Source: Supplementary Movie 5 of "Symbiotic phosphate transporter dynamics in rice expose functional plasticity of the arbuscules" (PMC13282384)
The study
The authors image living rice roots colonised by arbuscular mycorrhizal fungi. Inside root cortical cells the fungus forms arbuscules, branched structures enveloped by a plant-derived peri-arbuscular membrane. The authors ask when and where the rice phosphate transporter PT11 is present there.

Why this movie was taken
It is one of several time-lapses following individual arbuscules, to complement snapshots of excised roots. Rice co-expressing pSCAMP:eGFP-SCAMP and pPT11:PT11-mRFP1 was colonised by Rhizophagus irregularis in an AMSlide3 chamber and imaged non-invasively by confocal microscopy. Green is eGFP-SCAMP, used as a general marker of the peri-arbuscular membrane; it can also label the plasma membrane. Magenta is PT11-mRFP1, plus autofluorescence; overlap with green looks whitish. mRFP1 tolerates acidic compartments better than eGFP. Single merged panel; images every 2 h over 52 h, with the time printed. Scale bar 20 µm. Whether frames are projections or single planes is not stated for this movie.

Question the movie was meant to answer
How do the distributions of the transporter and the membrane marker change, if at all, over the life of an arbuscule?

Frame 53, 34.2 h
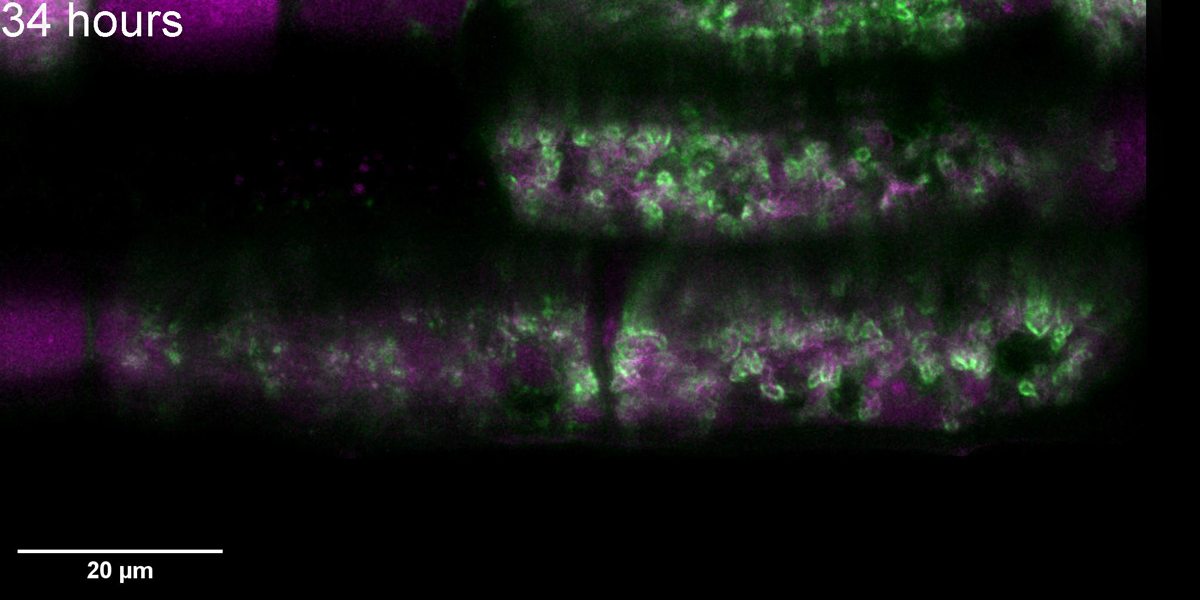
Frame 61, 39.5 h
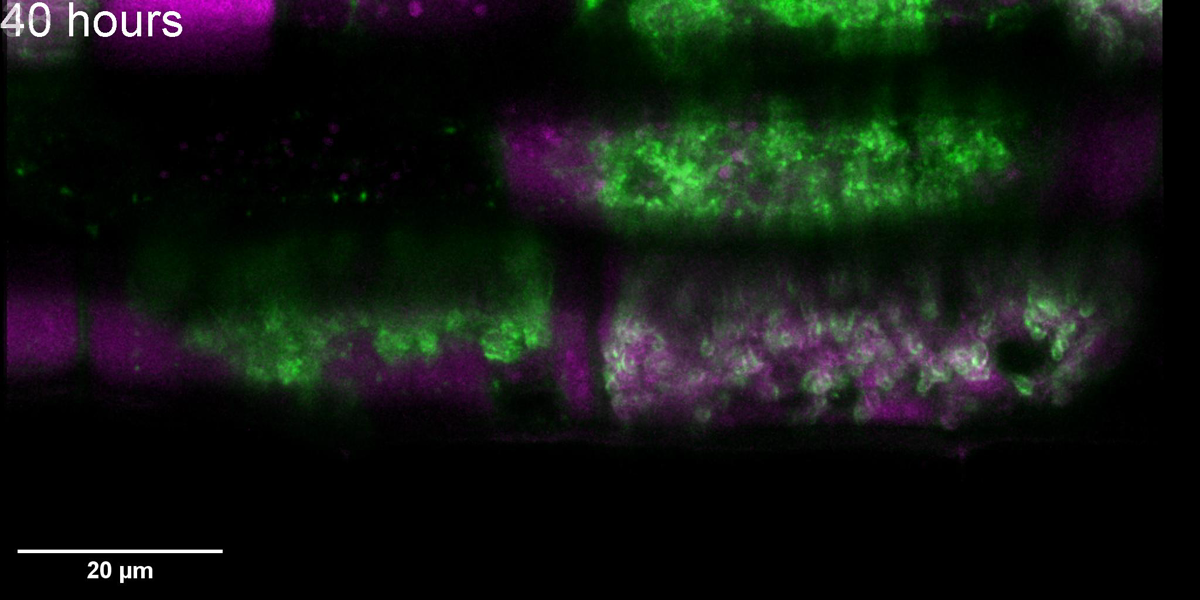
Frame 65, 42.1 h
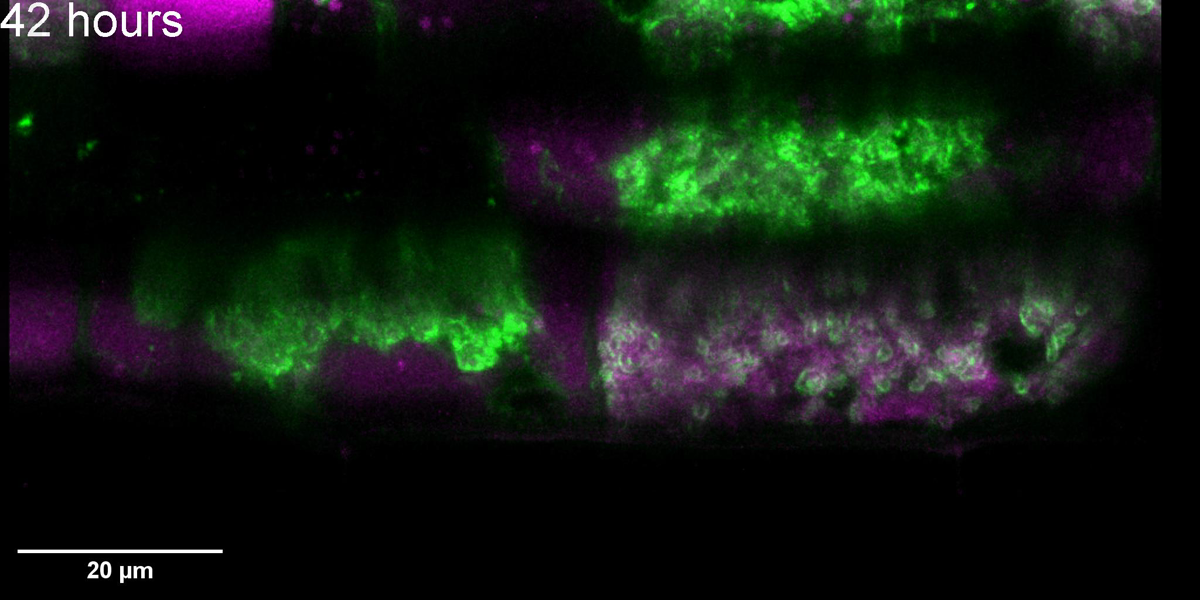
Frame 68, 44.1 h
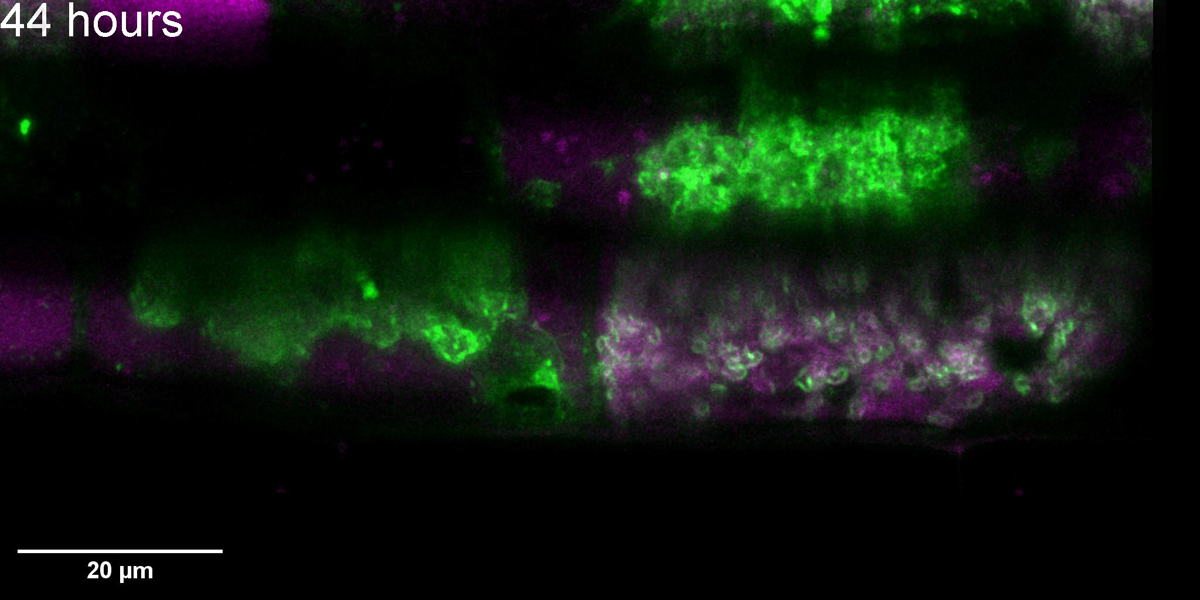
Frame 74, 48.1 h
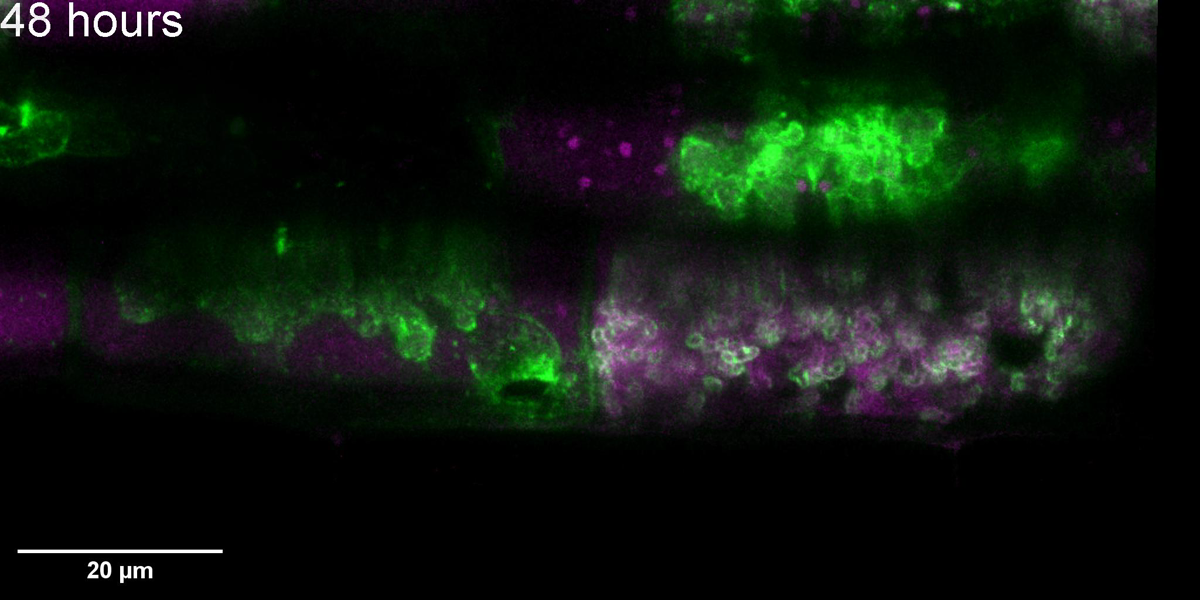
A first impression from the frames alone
The peri-arbuscular membrane changes identity within about 2-4 h at collapse: PT11 is lost while SCAMP stays. Seen: the upper arbuscule still has PT11 on its loops at the 36 h image, is mixed at 38 h and is a SCAMP-rich, PT11-poor granular mass by 40 h. The lower left and top-edge arbuscules switch at about 34-36 h. The lower right arbuscule keeps both proteins in the same images, so bleaching or a detector change is unlikely. Inference: so fast a loss of one membrane protein and not another suggests selective removal or sorting of PT11, not bulk membrane degradation. Halted PT11 synthesis combined with normal turnover could also explain it. The order of PT11 loss and loop breakdown is not resolved at 2 h sampling.

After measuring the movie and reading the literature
Collapsing arbuscules lose transporter faster than membrane marker
When a fungal arbuscule collapses inside a rice root cell, the plant's phosphate transporter is lost from the membrane around it, usually halving relative to a second membrane protein within 4 hours, which the source paper already reports as removal of the transporter upon collapse.

What cannot be tested here comes first: nothing in these movies separates removal of PT11 from stopped supply, and 2 h sampling does not settle the order of events.

An arbuscule is wrapped in plant membrane carrying a phosphate transporter, PT11 (magenta), and a general marker, SCAMP (green). The first reader saw the transporter vanish quickly at collapse while the marker stayed.

The loss is real. The file cross-fades images taken 2 h apart, so I used near-unblended frames and measured magenta per unit green on fine structures. The upper arbuscule fell from 0.47 at 36 h to 0.19 at 40 h; the lower left and top-edge ones from about 0.4 to 0.2 between 34 and 36 h; the lower right neighbour held near 0.4. Shifting one channel abolished the signal, and a young SCAMP-only arbuscule read 0.04-0.05. Across five movies the ratio halved within 4 h in 12 of 14 collapsing arbuscules and in 0 of 4 controls. Two were slower, one rests on a final image, and regions were not chosen blind.

'SCAMP stays' needs narrowing. In the upper arbuscule green rose, but in the other 12 tested it was 56-97% of plateau when PT11 dropped, and below 85% in eight. PT11 is lost preferentially, not against a constant marker. A slow ratio decline also precedes the drop, and controls drift. In the upper arbuscule shrinkage began before the fast loss, but over 13 arbuscules the order flips with the threshold used, so the reader was right that it is unresolved.

The most likely cause is stopped supply combined with clearance to the vacuole. PT11 promoter activity recovers after bleaching in 88% of mature, 47% of early-collapse and 0% of late-collapse cells. When the SCAMP promoter drives PT11, some remains as aggregates around collapsed arbuscules, whereas with its own promoter none is seen. This favours supply over purely selective removal, although aggregates are not normal membrane label. Vacuolar mRFP1 shows where the protein goes; eGFP would not reveal SCAMP taking the same route. A tag artefact is unlikely, as PT11-eGFP disappears too.

The source paper reports this finding: PT11 'removal upon collapse' whatever the lifespan, shown in Figs 3, 4 and S8, with this very arbuscule marked as collapsing after 36 h in Fig. S9C. A review credits earlier Medicago and rice work with the same loss. What remains new is a duration with a count: a modest addition to a known result.

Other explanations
1) Stopped synthesis plus ordinary fast turnover, SCAMP still made: about 40% as sufficient cause (overlaps the best explanation). For: promoter FRAP and Fig. 7A promoter swap. Against: no turnover rate measured; ratio drops sharply after many steadier hours.
2) Active, selective removal or sorting of PT11 with SCAMP left in place: about 15%. For: vacuolar mRFP1; SCAMP-promoter PT11 ends as aggregates. Against: persistence with the SCAMP promoter shows supply matters; SCAMP signal also falls in most arbuscules; eGFP would not report vacuolar SCAMP; no endosomal flux imaged.
3) Bulk membrane turnover with new SCAMP-bearing membrane: about 25%. For: SCAMP falls in 8 of 13. Not separable here.
4) Tag or pH artefact as cause of the loss: under 5%. Acid dims eGFP before mRFP1, opposite to the result; PT11-eGFP and PT11-mClover3 are also lost.
5) Bleaching, focus, gain or display: under 3%. Neighbours hold in the same images.
6) Packing of unresolved branches: under 10%. Green on/off contrast stays high as magenta contrast falls.

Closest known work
PMC13282384 (source, opened): same observation and movies; what is left is only a per-arbuscule duration and count.
PMC13655796 (opened, 2026 review): reports that MtPT4-GFP and OsPT11-GFP are undetectable in degenerating arbuscules (Pumplin & Harrison 2009; Kobae & Hata 2010; neither primary paper opened) and that removal factors are largely unknown. Same loss; no two-marker time-lapse.
PMC11808451 (opened): rapid collapse with eGFP-SCAMP and mobile SCAMP puncta; no transporter.
PMC6224560 (opened): ARK1-mRFP persists around collapsing branches; snapshots.
PMC13237562 found in search, not opened.

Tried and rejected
Region-mean magenta/green: contaminated by vacuolar magenta and cross-fading. My own first claim that retraction precedes PT11 loss: withdrawn; across 13 arbuscules the order depends on the threshold (6/4/3 versus 2/4/7), and the non-collapsing lower right control also crossed the fixed area threshold. My claim that SCAMP brightens at collapse: true for 1 of 13 at the moment of loss, so narrowed. Bleaching and gain: rejected by neighbours. Chance overlap: rejected by the shifted null. Transfer of all magenta to the vacuole: not supported, whole-cell magenta fell 54 to 31, although projection prevents a true budget. Green length after 44 h in the upper cell was unreliable and unused.

